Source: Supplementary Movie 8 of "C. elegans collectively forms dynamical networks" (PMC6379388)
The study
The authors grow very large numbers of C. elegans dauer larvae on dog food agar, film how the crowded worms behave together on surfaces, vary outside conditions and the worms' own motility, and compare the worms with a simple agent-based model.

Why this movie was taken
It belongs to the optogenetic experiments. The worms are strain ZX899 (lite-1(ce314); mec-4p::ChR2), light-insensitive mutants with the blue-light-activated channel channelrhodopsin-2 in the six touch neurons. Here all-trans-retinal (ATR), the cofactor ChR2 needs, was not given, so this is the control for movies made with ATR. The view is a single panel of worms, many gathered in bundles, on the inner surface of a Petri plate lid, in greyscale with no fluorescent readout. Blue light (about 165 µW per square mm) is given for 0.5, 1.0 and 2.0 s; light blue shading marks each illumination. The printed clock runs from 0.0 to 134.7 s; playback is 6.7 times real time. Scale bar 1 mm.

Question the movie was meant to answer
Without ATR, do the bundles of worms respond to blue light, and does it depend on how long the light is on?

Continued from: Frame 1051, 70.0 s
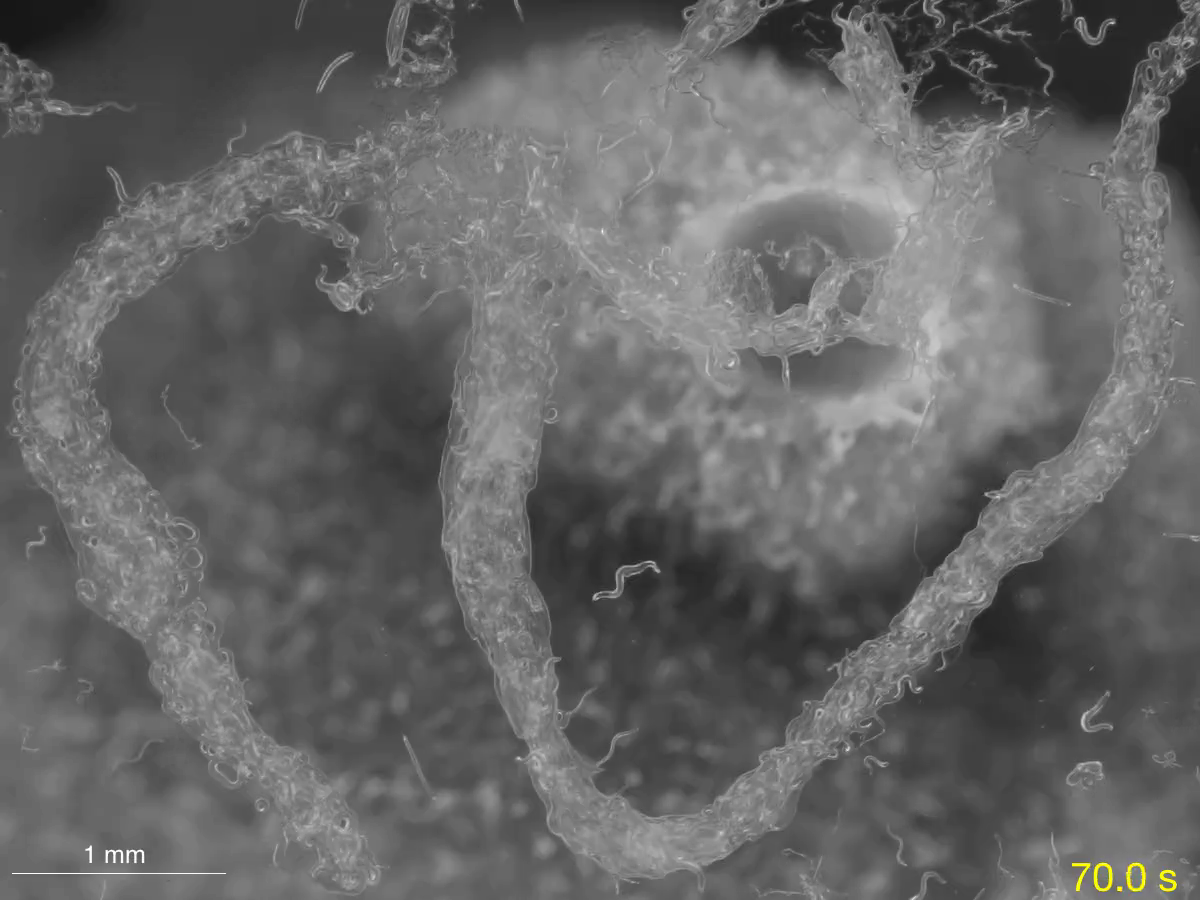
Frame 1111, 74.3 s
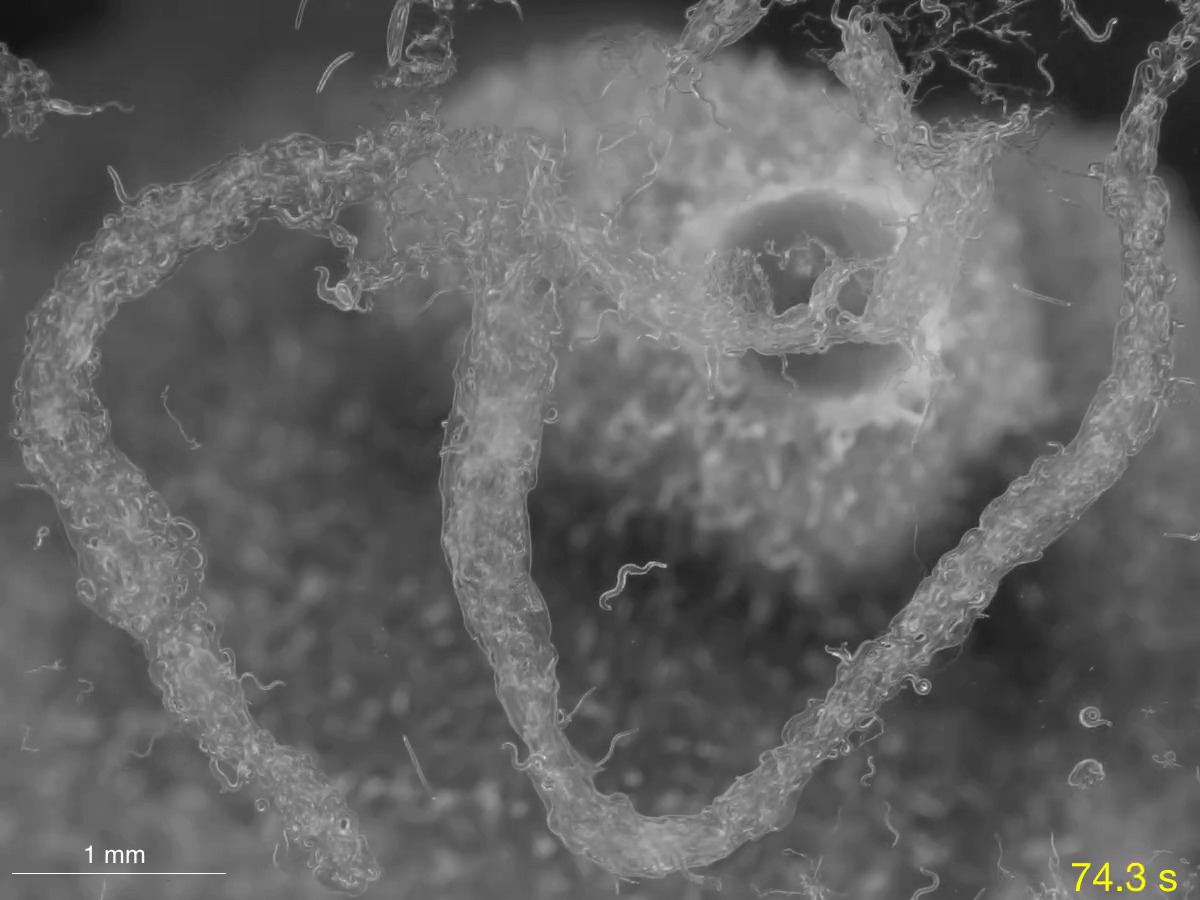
The bundles stay cohesive through the first 4.3 s after the longest pulse, so sustained light has not set off a group escape when a slightly delayed touch-neuron response would be expected. Their area and junctions hold to about 2%. The stirring that began in the light continues into the dark and then subsides: about 1 s after light-off worms across the left, central and right bundles still move about 1.4 times as much as before it, about 1.2 times by 3 s and little above baseline by 74 s. That is no stronger than after the shorter pulses, and no bundle frays. In the authors' matching movie with ATR, by contrast, 1.0 s of light made worms leave the bundles for a while and 2.0 s broke them up.

At the margins worms act in different ways. On the right-hand bundle, the anchored worm withdraws from view by 70.8 s; farther along, ends fork outward from the upper side, while one on the lower side hooks and closes into a ring by about 72.7 s, still attached. The folded worm beyond this bundle winds into a tight coil by 74.3 s, whereas the U-shaped worm at the far upper margin opens out. The light seems to raise activity without imposing one shared direction.

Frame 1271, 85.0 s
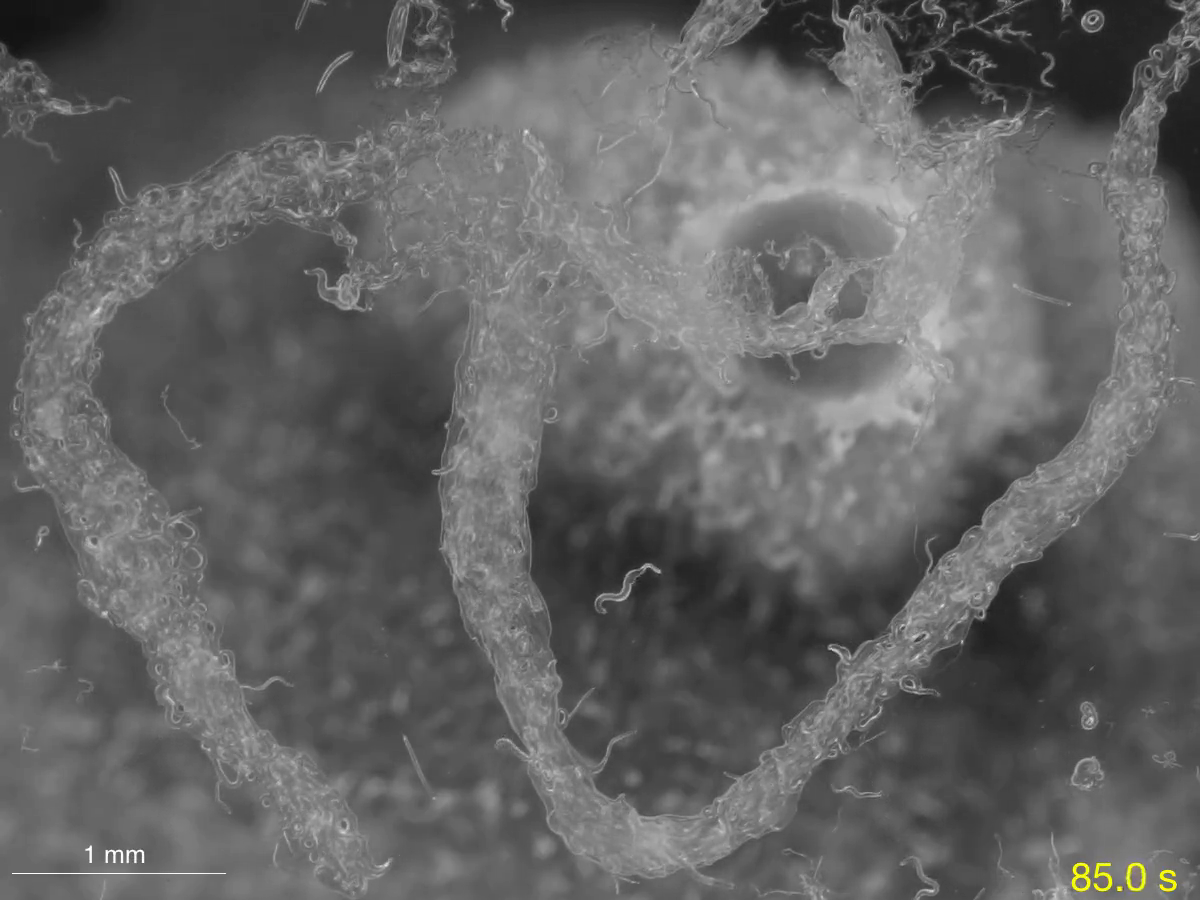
The bundles remain cohesive 15 s after the longest pulse, so the delayed dispersal I left open does not appear. At four times the first exposure the network still neither loosens nor sheds worms, which fits ChR2 without retinal barely activating the touch neurons. The brief stir after the light does not rebuild: activity stays close to its earlier dark level, and some ends emerge while others draw in.

On the right-hand bundle, the ring on the lower side loosens into a flattened loop with one end extended, still attached. Opposite it, the forked ends stretch out until about 81 s, then shorten into a hook, and farther along another end emerges from about 80 s. Capillary adhesion probably keeps these bending bodies anchored.

Free worms again differ. The coil beyond this bundle opens by about 80 s, then refolds, while the worm at the far upper margin coils by 79.7 s and stays closed. The isolated group bends and re-extends without travelling. These reversible, unsynchronized changes favour spontaneous motor activity.

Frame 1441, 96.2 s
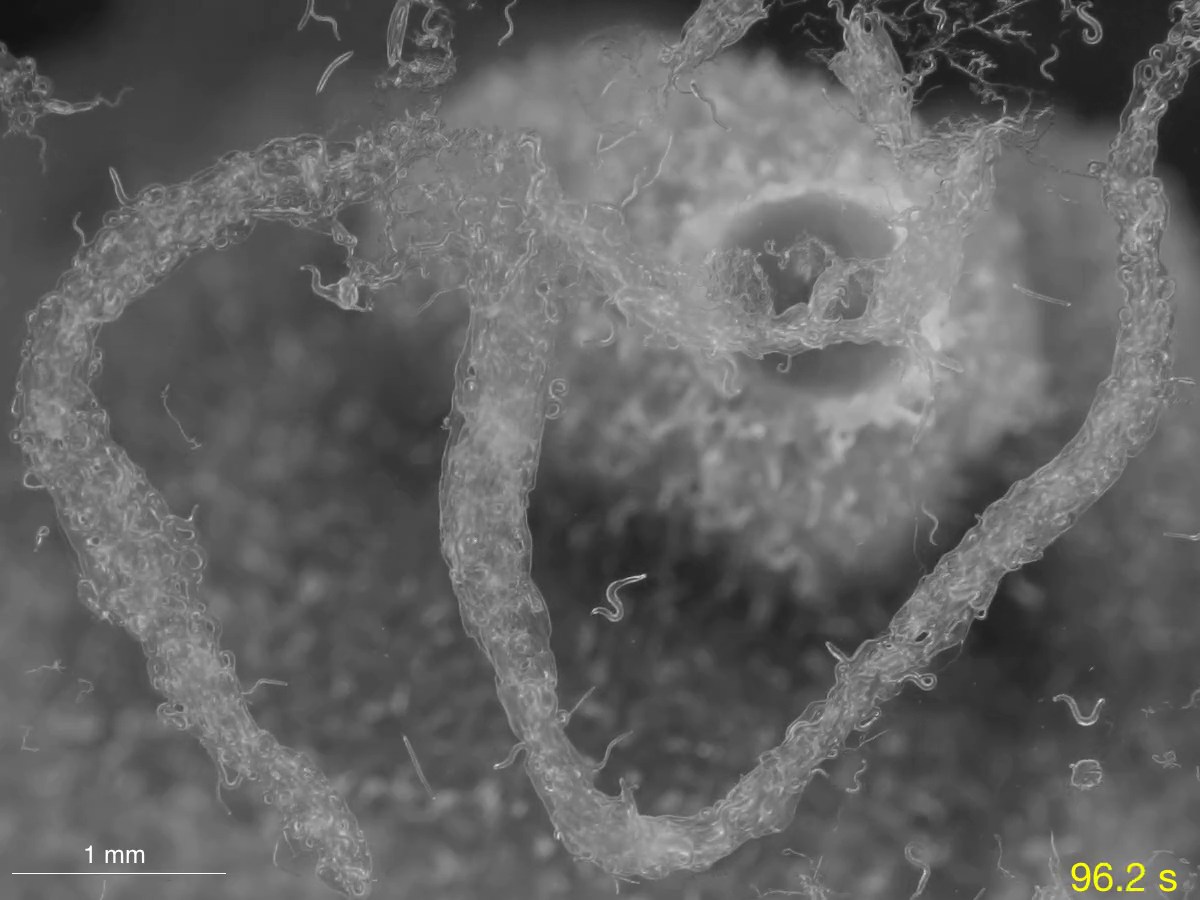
The bundles remain cohesive about 26 s after the longest pulse, with no illumination marked, so even a much delayed dispersal does not appear. Worms still cross their margins in both directions: an end appears at the bend joining the central and right-hand bundles, while ends at the left bundle's tip and outer side draw in.

On the right-hand bundle's upper side, the end that emerged around 81 s appears to come free by 96.2 s, lying just off the margin. Bending probably broke its water film's contact, but one slow exit is not an escape wave. On the lower side, the looped worm closes into a ring by about 89 s, then partly reopens, still attached.

Both free coils now open, but separately: the one beyond the right-hand bundle from about 87 to 89 s, ending as a broad U, and the one at the far upper margin only by 92.5 s, reaching an S. The isolated group folds and re-extends without travelling. This staggered timing again favours spontaneous motor activity.

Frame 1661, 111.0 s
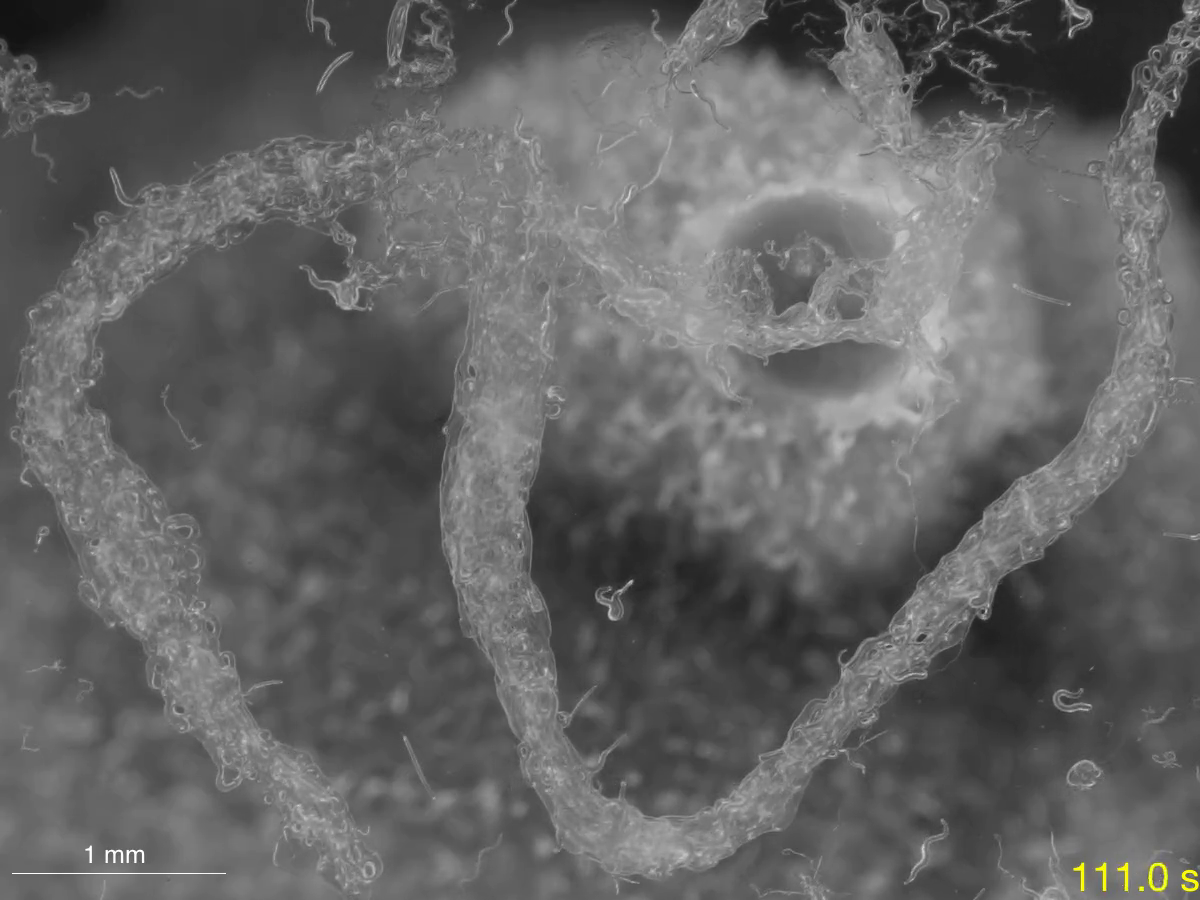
The bundles remain cohesive 41 s after the longest pulse, with no light marked, while single worms leave and rejoin at the margins. The worm that had come free on the right-hand bundle's upper side now truly travels, about 0.2 mm toward the strand below the opening by 104 s and about 0.3 mm by 111.0 s, slowing from nearly 30 to about 15 µm/s. By 104 s it lies in line with a thin thread that has run out from the bundle since the start, so it did not make this line; the thread or the moisture along it may guide the worm. A free worm's undulation can thus produce thrust. Two more worms part from the far-left cluster between about 107 and 111 s, each after hanging from it by one end, and lie close to it.

Capture continues too: the ring on the right-hand bundle's lower side flattens by about 104 s and is drawn against the margin.

The worm beyond this bundle passes from U to S, then hooks tightly by 111.0 s. The isolated group folds back into three arms, as expected of two worms stuck together; it has crept only about 0.2 mm from its starting place. These separate timings, long after the light, again suggest spontaneous activity.

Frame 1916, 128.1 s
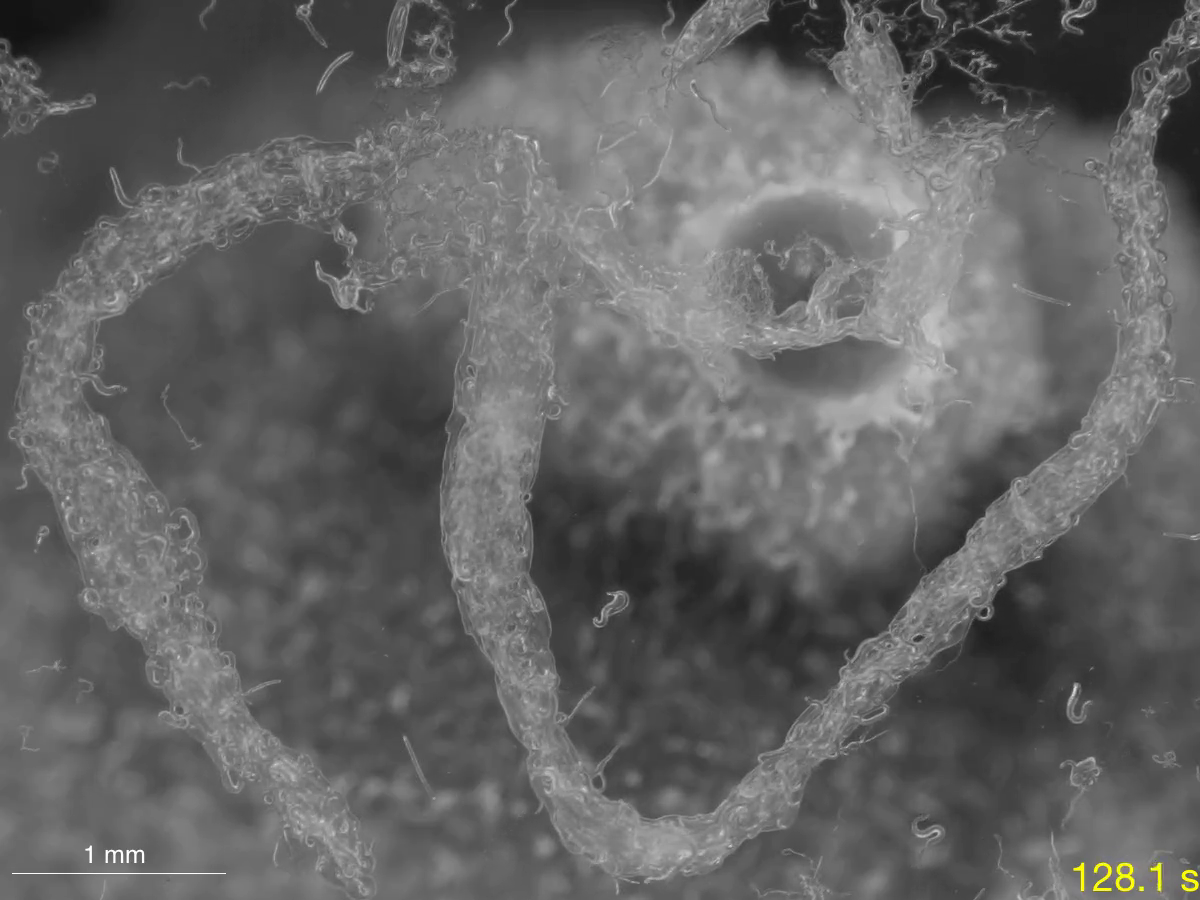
The bundles stay cohesive 58 s after the longest pulse, with no light marked, while single worms keep meeting and parting. A free worm beyond the right-hand bundle travels toward a compact coil and touches it by about 117.5 s. Its body shortens into the coil until, at about 124.3 s, its last end disappears on the near side while a thin end already shows on the opposite side, in line with its path. By 128.1 s about 0.2 mm of body hangs out there. The worm is therefore probably crawling through or under the coil rather than joining it, although this could be another member pushed out. Its undulation evidently drives it, and contact between water films does not stop it. The coil stirs at the same time, hooking another end out from about 125 s.

The neighbouring free worm passes from U to S, folds, and returns to a U without travelling. The isolated group closes its three arms by 113.9 s, curls, then reopens into a shallow S. On the left bundle's inner side a hooked end pushes out, while the end hanging below the bridge draws in. These opposing movements again suggest spontaneous activity balanced by adhesion.

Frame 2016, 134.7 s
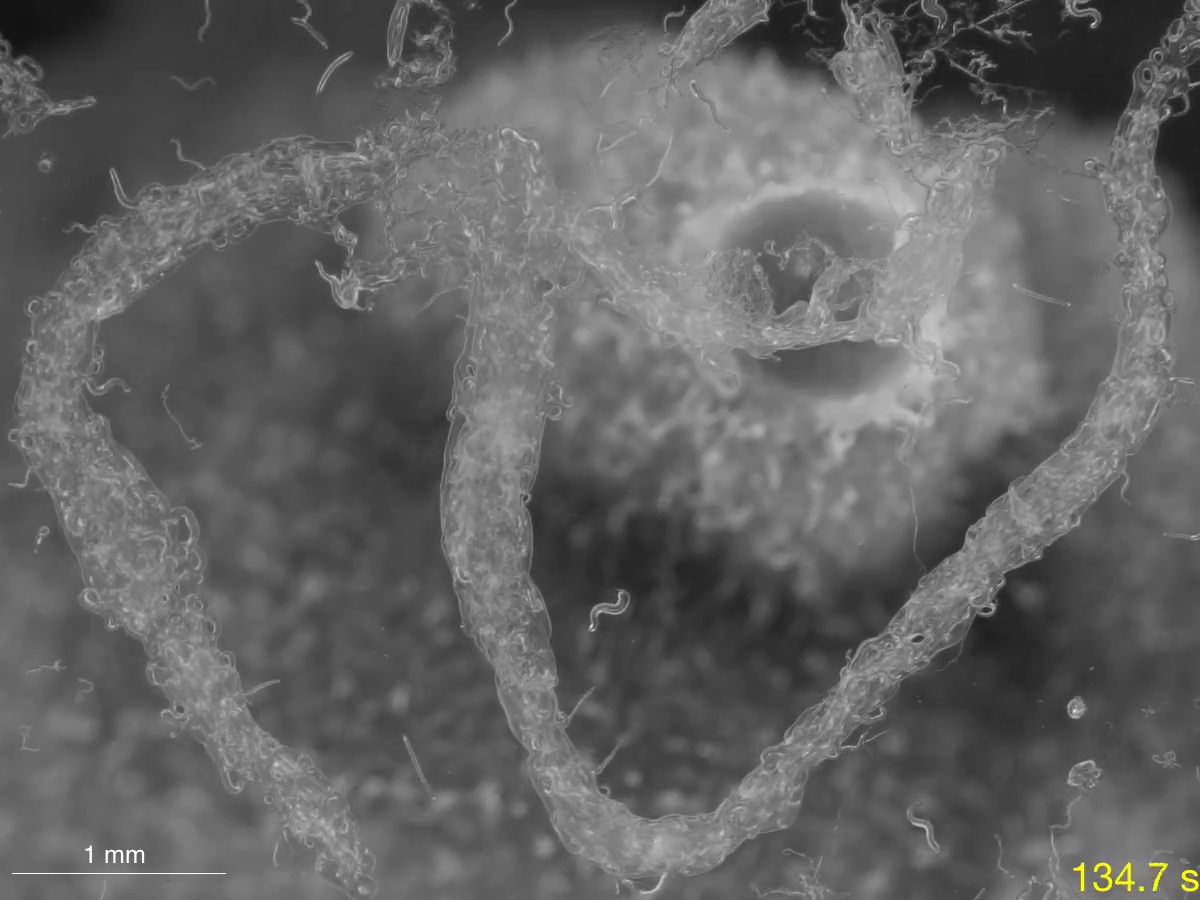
The bundle network ends the movie intact, nearly 65 s after the longest pulse, with worms still bending out at scattered margins. One end emerges from the right-hand bundle's outer side and another hooks out where that bundle joins the central one, while the small ring on its lower side stays attached.

Free worms again do different things. Beyond this bundle, the U-shaped worm closes a loop at one end by about 129 s, then draws in the rest and is tightly coiled by 133.7 s, probably with its water film helping to hold the coil. Below it, the body leaving the far side of the compact coil lengthens to nearly 0.3 mm, so contact has not held it. A lower neighbour unfolds into a long S. The isolated group curls by 130 to 131 s, then reopens into an S.

Across 0.5, 1.0 and 2.0 s exposures, no bundle loosened or dispersed. Each pulse was followed only by a stir of similar size, fading over seconds, with no clear dependence on duration. That fits ChR2 without retinal barely driving the touch neurons; what caused the stir remains open. With ATR, the authors' matching movie shows bundles loosening for a while after 1.0 s and breaking up after 2.0 s.

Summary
Dauer larvae hold a crowd together while each keeps moving. Body-wall muscles bend each worm, and surface tension in the shared water film probably binds the bodies into bundles several worms deep. Bundle outlines and junctions at 134.7 s nearly match those at 0.0 s (bundle area changes by about 4% or less), although worms reshuffle inside and heads or tails push out and draw back throughout. Three light pulses (about 7.8 to 8.0 s, 34.5 to 35.0 s and 68.2 to 69.8 s) bring no loosening or dispersal. Each is followed by a brief stir: about 1 s after light-off worms inside the bundles move about 1.4 to 1.5 times as much as in the dark before, falling to 1.1 to 1.25 times by about 3 s. Without retinal, ChR2 should pass almost no current, so the touch neurons should send no escape command. Single worms still cross the margins: one comes free at about 36.6 s, one is drawn in at about 63 to 67 s, and one comes free by 96.2 s and travels about 0.3 mm by 111 s. Apart from the stirs, their scattered timing suggests spontaneous activity.

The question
Without ATR, the bundles keep their form under blue light, and 0.5, 1.0 and 2.0 s exposures look alike. The movie answers this clearly for collective dispersal: margins and junctions hold through each pulse and remain intact at 19.0, 46.0, 85.0 and 134.7 s. In the authors' matching movie with ATR, 0.5 s causes no obvious change, 1.0 s makes some worms leave and return, and 2.0 s breaks the bundles up, so only the two longer pulses are informative here. That contrast supports a dependence on working ChR2, as in touch-neuron experiments where light-evoked reversals need retinal [PMC10617738]. The ATR bundles already looked frayed before their 2.0 s pulse, so the starting states differ. The worms are not wholly unresponsive: the stir is seen after all three pulses, begins within the light in the longest one, and does not grow clearly with duration. Shading and video compression blur its onset, each duration is tested once, and nothing here reports its cause.

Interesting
Light without ATR is followed by a brief stir. I am fairly sure of the rise, because the same measure hardly rises at the movie's start, where compression resets too, but not of its source. It could be residual light sensing, since lite-1 mutants keep some responsiveness to light [PMC12135013], a trace of retinal, warming, or vibration at switching. Worms lacking ChR2, light of another colour at equal heat, and a dummy switch would separate these.

Bundles keep their shape while their members reshuffle. I am confident of the shape, less so of the mechanism: neighbours may exchange places as in a fluid, or merely bend in place. Sparse fluorescent worms tracked inside bundles would tell.

Contact between worms does not always capture. One worm is drawn into a bundle at 63 to 67 s, but another enters a free coil from about 117.5 s and a body emerges opposite by 124.3 s, so it probably passes through. Film thickness may decide. Changing humidity or adding surfactant, with single worms labelled, could test this.

Free bodies differ in mobility: the isolated pair creeps only about 0.2 mm in over two minutes, one worm travels 0.3 mm in 15 s, and some straight bodies never move. Film thickness may limit thrust, while the straight bodies may be quiescent, dead or empty cuticles. I am sure of the difference but not the cause. Film measurement, gentle prodding and a viability dye would help.

